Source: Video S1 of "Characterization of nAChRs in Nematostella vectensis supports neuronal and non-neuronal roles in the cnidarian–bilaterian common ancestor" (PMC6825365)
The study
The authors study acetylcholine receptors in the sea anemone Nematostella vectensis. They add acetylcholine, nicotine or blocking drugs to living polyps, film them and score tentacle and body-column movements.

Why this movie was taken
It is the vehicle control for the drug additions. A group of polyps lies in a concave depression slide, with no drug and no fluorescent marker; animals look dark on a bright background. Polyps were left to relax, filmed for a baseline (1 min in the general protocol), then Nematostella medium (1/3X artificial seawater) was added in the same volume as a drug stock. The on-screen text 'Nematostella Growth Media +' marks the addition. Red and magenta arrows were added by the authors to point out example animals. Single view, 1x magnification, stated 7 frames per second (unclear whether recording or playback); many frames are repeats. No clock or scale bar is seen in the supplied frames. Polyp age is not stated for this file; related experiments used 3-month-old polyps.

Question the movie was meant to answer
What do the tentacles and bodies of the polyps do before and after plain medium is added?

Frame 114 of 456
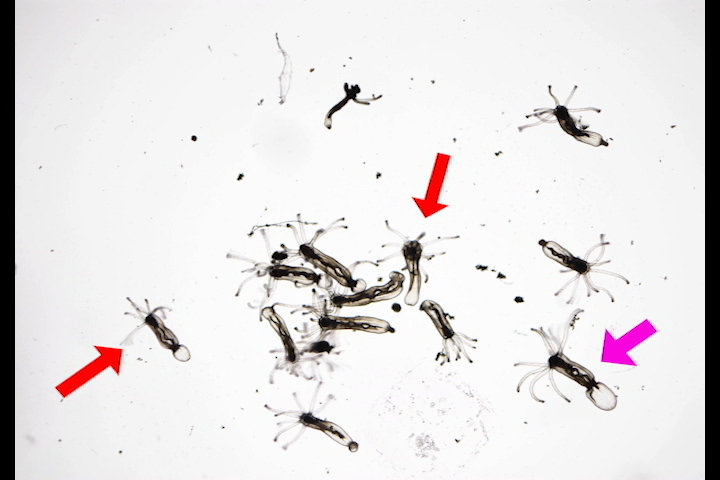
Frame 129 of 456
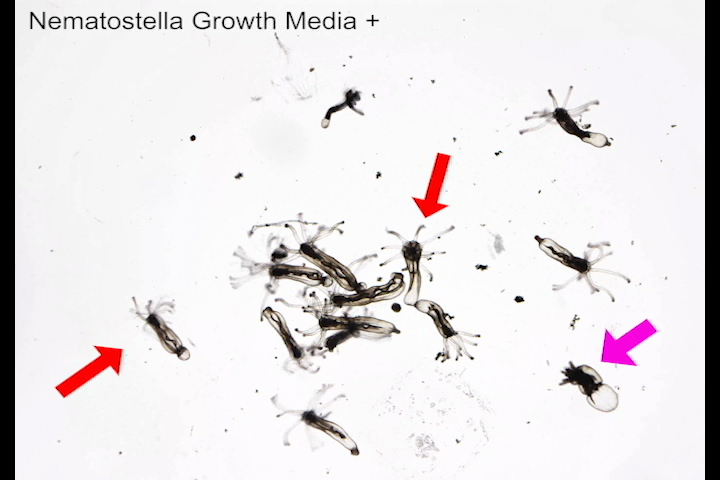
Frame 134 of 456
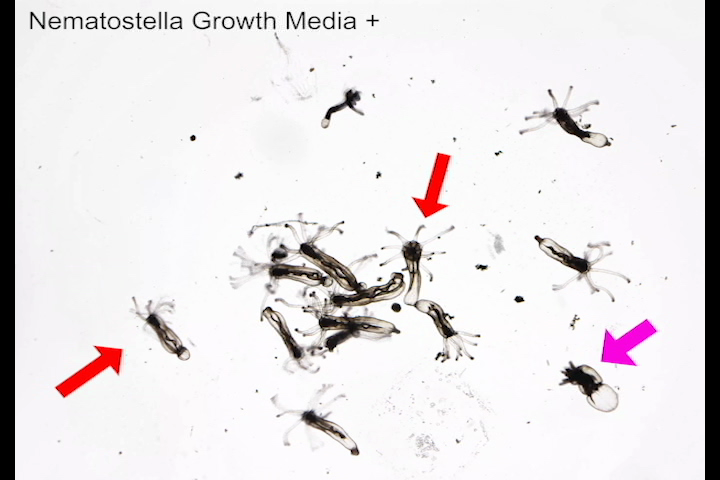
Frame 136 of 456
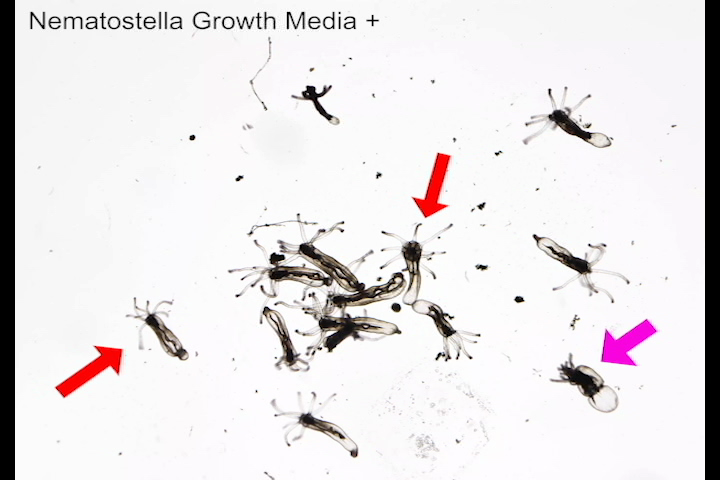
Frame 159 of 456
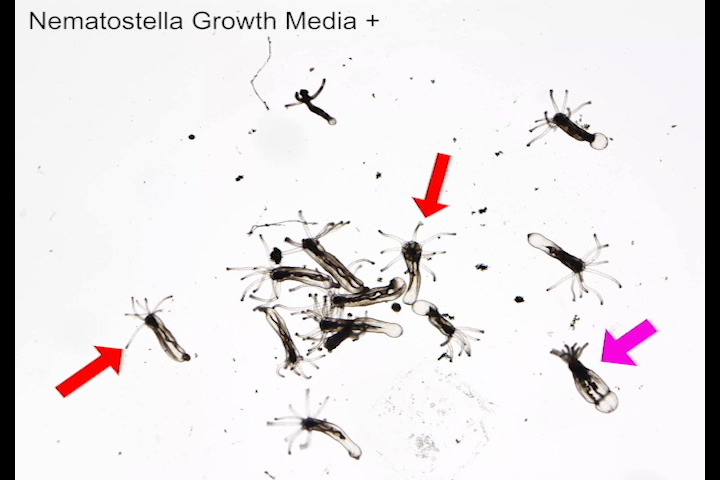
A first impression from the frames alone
Withdrawals begin only when a ring has already ballooned the physa. Seen: in all three withdrawals (near frames 129, 363-376 and 415-428) a clear, swollen physa is already present, then the column and tentacles shorten. The two withdrawals of the magenta-arrowed animal are about 300 frames apart, close to twice its roughly 142-frame physa-closure interval, so they fall near the same phase two cycles apart. Inference: slow peristalsis may gate fast longitudinal contraction, through shared neural excitability, stretch of the physa wall, or because a filled physa gives displaced water somewhere to go. If real, the response to a drug or touch would depend on when in the cycle it arrives. Three events could be chance, as balloons occupy much of each cycle.

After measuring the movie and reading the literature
Do anemones retract mainly when their base is swollen?
In this control movie of small sea anemones, all three sudden withdrawals scored came while the base was swollen by a squeezing wave, but the base is swollen about half the time, the timing test is not significant, and a polyp in another movie withdrew without it, so no link is shown.

First, the limits. The decisive test, identical stimuli at known phases of the squeezing cycle, cannot be run on these files, and the phase test that can be run is not significant.

The polyps run a steady peristaltic cycle. A ring pinches the column, moves toward the base, shuts off a clear swollen physa, then squeezes it to a dark knob before the body lengthens. The first reader proposed that withdrawal begins only when the balloon is present.

The description is right for 3 of 3 scored withdrawals in 2 of 5 isolated polyps: the clear physa was 16-20 pixels long just before each. Timing is coarse, with 61 distinct images, and one event spans the cut where medium was added.

The inference is much weaker. A clear physa is present in 57% and 52% of images of these two polyps, so three of three has a naive chance of 0.17. Large-balloon cut-offs reach 0.04-0.01 but were chosen afterwards. The circular test gives p = 0.085 by event and 0.25 by animal. The magenta polyp also passed a full balloon without withdrawing, and column shortening occurs in every measured cycle of two polyps, so only tentacle retraction marks the third event.

Other movies cut both ways. Of five polyps scored under acetylcholine, two withdrew the whole column, both with a clear or filling physa; three contracted tentacles without a comparable collapse, two of them with a closed physa. One nicotine polyp withdrew fully with no balloon. So a filled physa is not physically required, although a drug may override a normal bias, and tentacle contraction is not restricted to the balloon phase. Published control stills also show swollen physae with extended tentacles.

The paper reports about 15% control contractions and counts peristaltic waves. The text passages and Figures 1, 3, 4 and S4 that I examined do not relate the two. Searches found no Nematostella study of this; a Hydra touch study is nearest, without sorting by peristaltic phase in the passages read.

What is seen is co-occurrence. Excitability, stretch and displaced water are all untested. I judge chance overlap with a long ordinary phase most likely, about 75% (inference). A bias of whole-column withdrawal toward a filling or filled physa, resting on 4 of 5 events pooled over three treatments, stands at about 15%. Timed flow pulses in many isolated, drug-free polyps, with column and tentacles scored separately, would settle it.

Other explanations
(a) Soft phase bias of whole-column withdrawal (about 15%). For: 4 of 5 whole-column withdrawals scored across three movies (2 magenta, 2 acetylcholine, against 1 nicotine) began with a clear or filling physa. Against: non-significant phase test, three different stimuli pooled, post hoc selection, a balloon cycle with no withdrawal. The left acetylcholine polyp withdrew while the physa was filling without a tight neck, and the cluster polyp likewise, an earlier stage than magenta. The needed test, identical pulses at known phases, cannot be run on these files. Excitability, wall stretch and water displacement cannot be separated.
(b) A filled physa is required (under 3%). Against: nicotine polyp, 151-159, narrow aboral end and no clear physa. Caveat: drug-treated and apparently larger.
(c) Amplified cyclic shortening (about 7%). For: top-right shortens 13.3 px against 7.9-10.1 px before. Against: magenta falls 43 and 23 px of contour in one image step, with most or all tentacles.
(d) Splice artefact: no cut at events 2 and 3. For event 1 the onset may be hidden by the cut, but the physa has the same place and state on both sides.

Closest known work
Nearest opened: PMC6825365 (source, passages and figures): both behaviours in the same animals, scored separately; what is left is only their relative timing.
PMC8324302 (Hydra mechanosensory behaviour, opened in passages): probability of contraction after touch against spontaneous contraction; the passages read do not sort responses by peristaltic phase; no physa.
PMC13089338 (aboral pressure valve in Nematostella, opened; word search returned only muscle-development passages): abstract reports aboral fluid release under hydraulic pressure in morphogenesis; not withdrawal timing.
PMC7452734 (Hydra contraction bursts, abstract only): conditions that alter contraction.
From memory, unchecked: classical Metridium and Calliactis work on slow spontaneous and fast contraction, which would make the general idea unsurprising.

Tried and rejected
Whole-silhouette length and clear-area traces: contaminated by tentacles and arrows; replaced by contour overlay and clear length, which still includes tentacle roots. Automatic lengths for left and bottom polyps failed in places (jumps above 110 px) and were not used. Cluster polyps in the main movie overlap and were not scored. Neck width and acetylcholine column lengths were judged by eye, not measured. Circular phase test now run: not significant. Motion scan of three other movies: two largest late S4 peaks were displacements; other peaks not inspected. Ten literature searches gave no direct match.

